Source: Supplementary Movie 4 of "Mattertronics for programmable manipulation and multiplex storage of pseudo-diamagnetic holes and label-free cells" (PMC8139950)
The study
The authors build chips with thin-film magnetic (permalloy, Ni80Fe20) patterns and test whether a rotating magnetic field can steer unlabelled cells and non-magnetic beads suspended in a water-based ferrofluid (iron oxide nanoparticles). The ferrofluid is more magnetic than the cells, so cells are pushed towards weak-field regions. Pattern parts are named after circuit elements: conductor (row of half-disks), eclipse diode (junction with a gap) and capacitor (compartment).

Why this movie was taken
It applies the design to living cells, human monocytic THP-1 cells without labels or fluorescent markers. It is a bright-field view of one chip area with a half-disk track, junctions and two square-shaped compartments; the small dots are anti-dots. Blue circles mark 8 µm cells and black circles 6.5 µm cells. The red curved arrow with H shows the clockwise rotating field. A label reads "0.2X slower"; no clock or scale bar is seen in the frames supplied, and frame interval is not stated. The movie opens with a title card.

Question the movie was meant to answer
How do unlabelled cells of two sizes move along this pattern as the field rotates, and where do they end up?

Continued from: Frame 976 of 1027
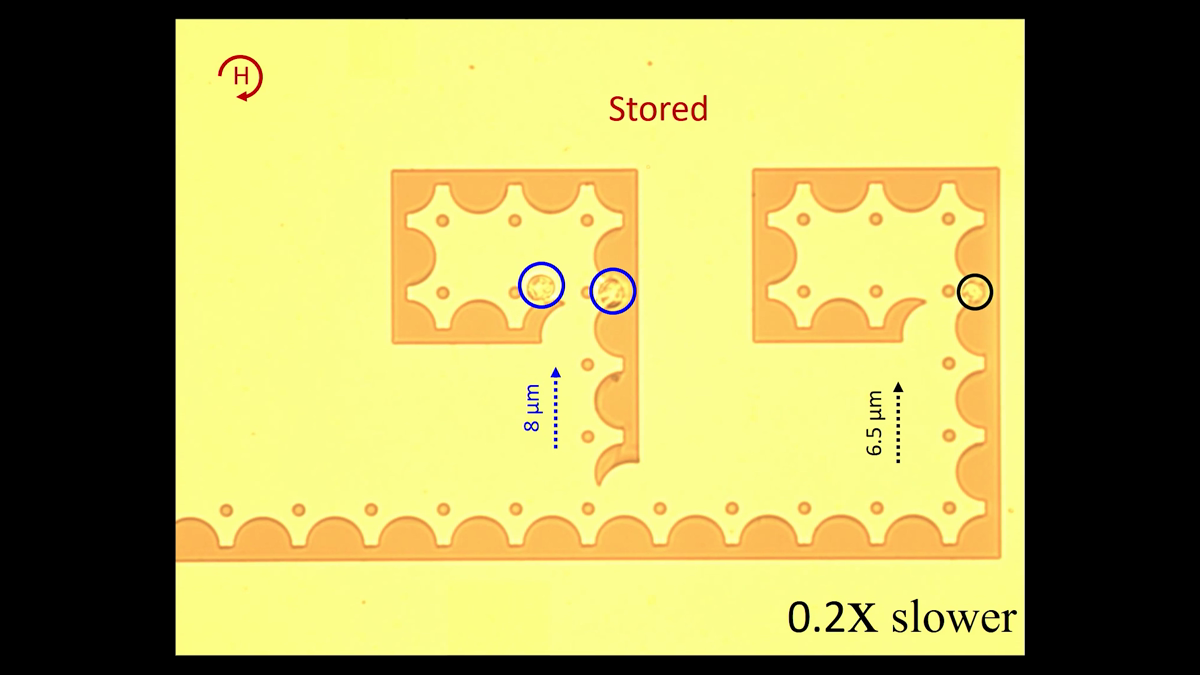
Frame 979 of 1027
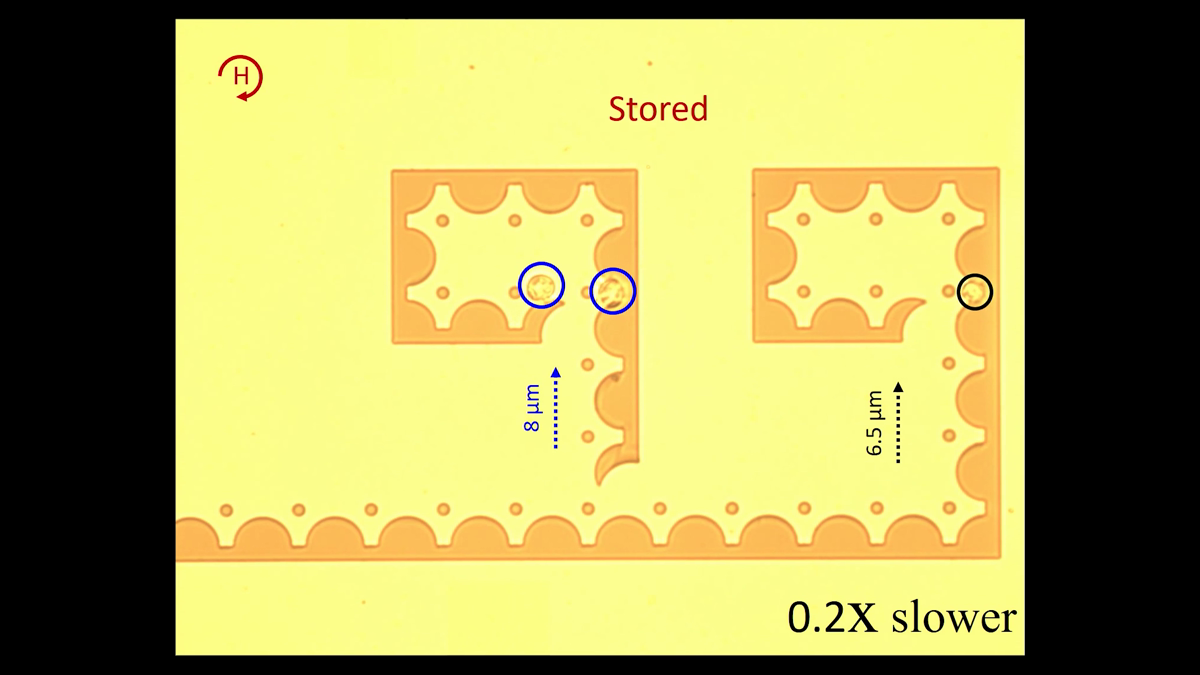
The three THP-1 cells do not visibly move over this interval. The first 8 µm cell stays on the inner edge of the near compartment's exit tip, the second stays in the corner gap just inside the doorway, and the 6.5 µm cell stays in the matching gap of the far compartment. All three are circled under the "Stored" label, so playback is probably paused again, and the stillness is not evidence of trapping or sticking.

The evidence for storage remains the earlier return of one cell of each size from its exit tip. The second 8 µm cell has only entered, and the first is about to be tested again. The cells remain rounded and unspread. The second 8 µm cell looks coarser and darker inside than the first, probably because it sits at a different height or over the pattern edge. Shape alone does not show that the cells are alive or unharmed by the ferrofluid.

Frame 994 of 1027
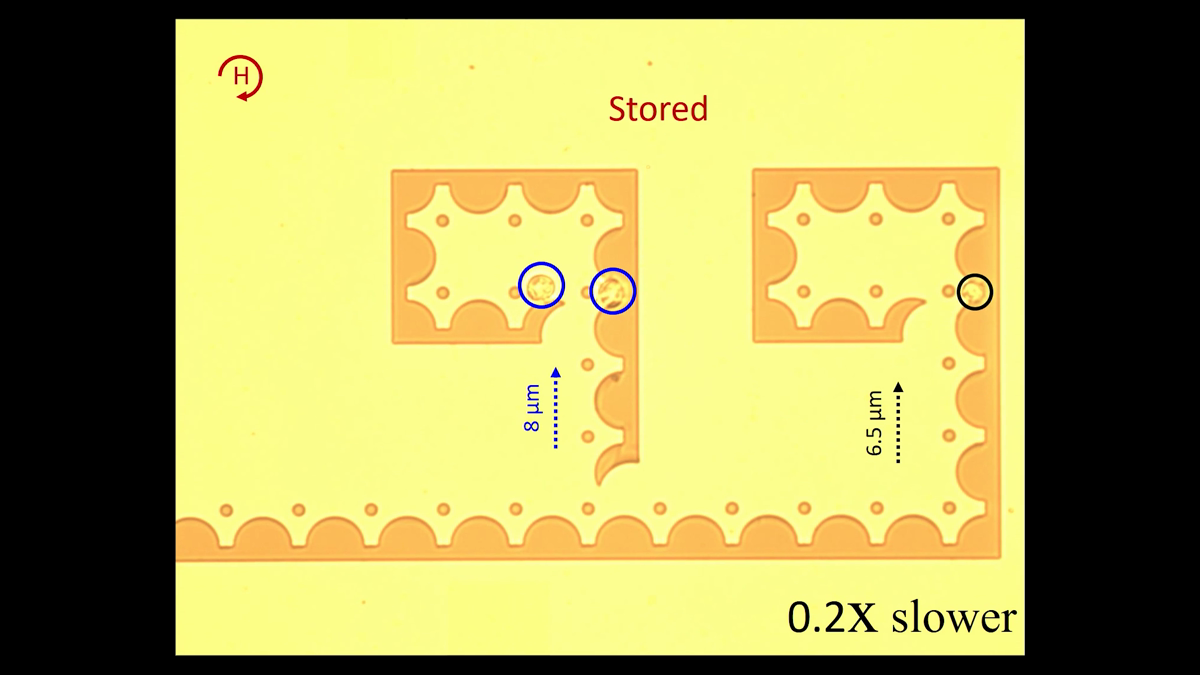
The three THP-1 cells again show no visible movement: the first 8 µm cell stays on the inner edge of the near compartment's exit tip, the second in the corner gap inside the doorway, and the 6.5 µm cell in the matching gap of the far compartment. All three remain circled and even their internal texture is unchanged, so this is almost certainly the same paused view. Suspended cells in a liquid would normally jitter or turn slightly, even if the field had stopped.

This interval therefore neither strengthens nor weakens the case for storage, which still rests on one cell of each size having come back from its exit tip. The first 8 µm cell's second retention test and the second cell's first remain unresolved. The cells still look rounded and unspread, but that comes from the same held view and adds nothing on their condition.

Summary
Two-dimensional transport here is passive: rounded, unattached THP-1 cells act as magnetic holes in the ferrofluid and are probably carried by weak-field sites that slide along the edges of half-disk openings in the permalloy film as the field turns. From frames 103 to 118, an 8 µm and a 6.5 µm cell swing over their half-disks in step. At about frames 139–167 the larger leaves the crown beneath the branch tip, moves back and slips round the tip onto the branch; the smaller crosses the same crown one step later and stays on the track. The larger enters the near compartment by frame 265, circulates, meets the exit tip at 652–664, is in the doorway at 679 and is back in the corner gap by about 697. The smaller reaches the far compartment by frame 559, rounds its exit tip at about 901–925 and is back in its corner gap by 976. A second 8 µm cell appears by frame 511, drops back from the junction at about 833–841, crosses at about 869–877 and enters the near compartment by 976. Storage means confined circulation; stillness at about 51–99, 269–317, 561–609 and from 977 is paused playback. Frame numbers are the only usable clock.

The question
Largely answered for these three cells. Both sizes advance one period per step of about 41 frames, with perpendicular rows half a step apart and opposite-facing rows in phase; this argues against bulk flow or crawling. At the junction both 8 µm cells take the branch and the 6.5 µm cell does not. One cell of each size came back from its exit tip, so retention is supported. The second 8 µm cell had only entered when last seen. Three cells and no field-off or reversed-field control leave efficiency, size threshold and mechanism unproven.

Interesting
The cells spin as they travel. The 6.5 µm cell's point turns steadily clockwise, a half turn per step, facing forward at one crown and backward at the next; the 8 µm cells' internal texture also recurs about every two steps. With the row phases, this suggests that one step is half a field turn and that the cells turn with the field, though rolling along the edge could contribute. I am fairly confident of the rotation, less of its cause. Test by recording field angle and comparing round with elongated beads. Whether the point is a bleb, protrusion or debris is unknown; a membrane dye and blebbistatin could help decide.

The second 8 µm cell fell back to the track once before crossing. Cells of similar diameter may differ in density, stiffness or riding height, or size may lie near the threshold. The delay is clear, its cause uncertain. Test by tracking many cells with measured volume and height.

The stated diameters are small for THP-1, for which 15–20 µm was found in cytospun cells, a preparation that may flatten them (PMC8674877). These cells could be shrunken by the ferrofluid, dying or a selected small subset. I am moderately confident the sizes are unusual, not why. Test with size distributions before and after ferrofluid, plus annexin V and a membrane-exclusion dye.

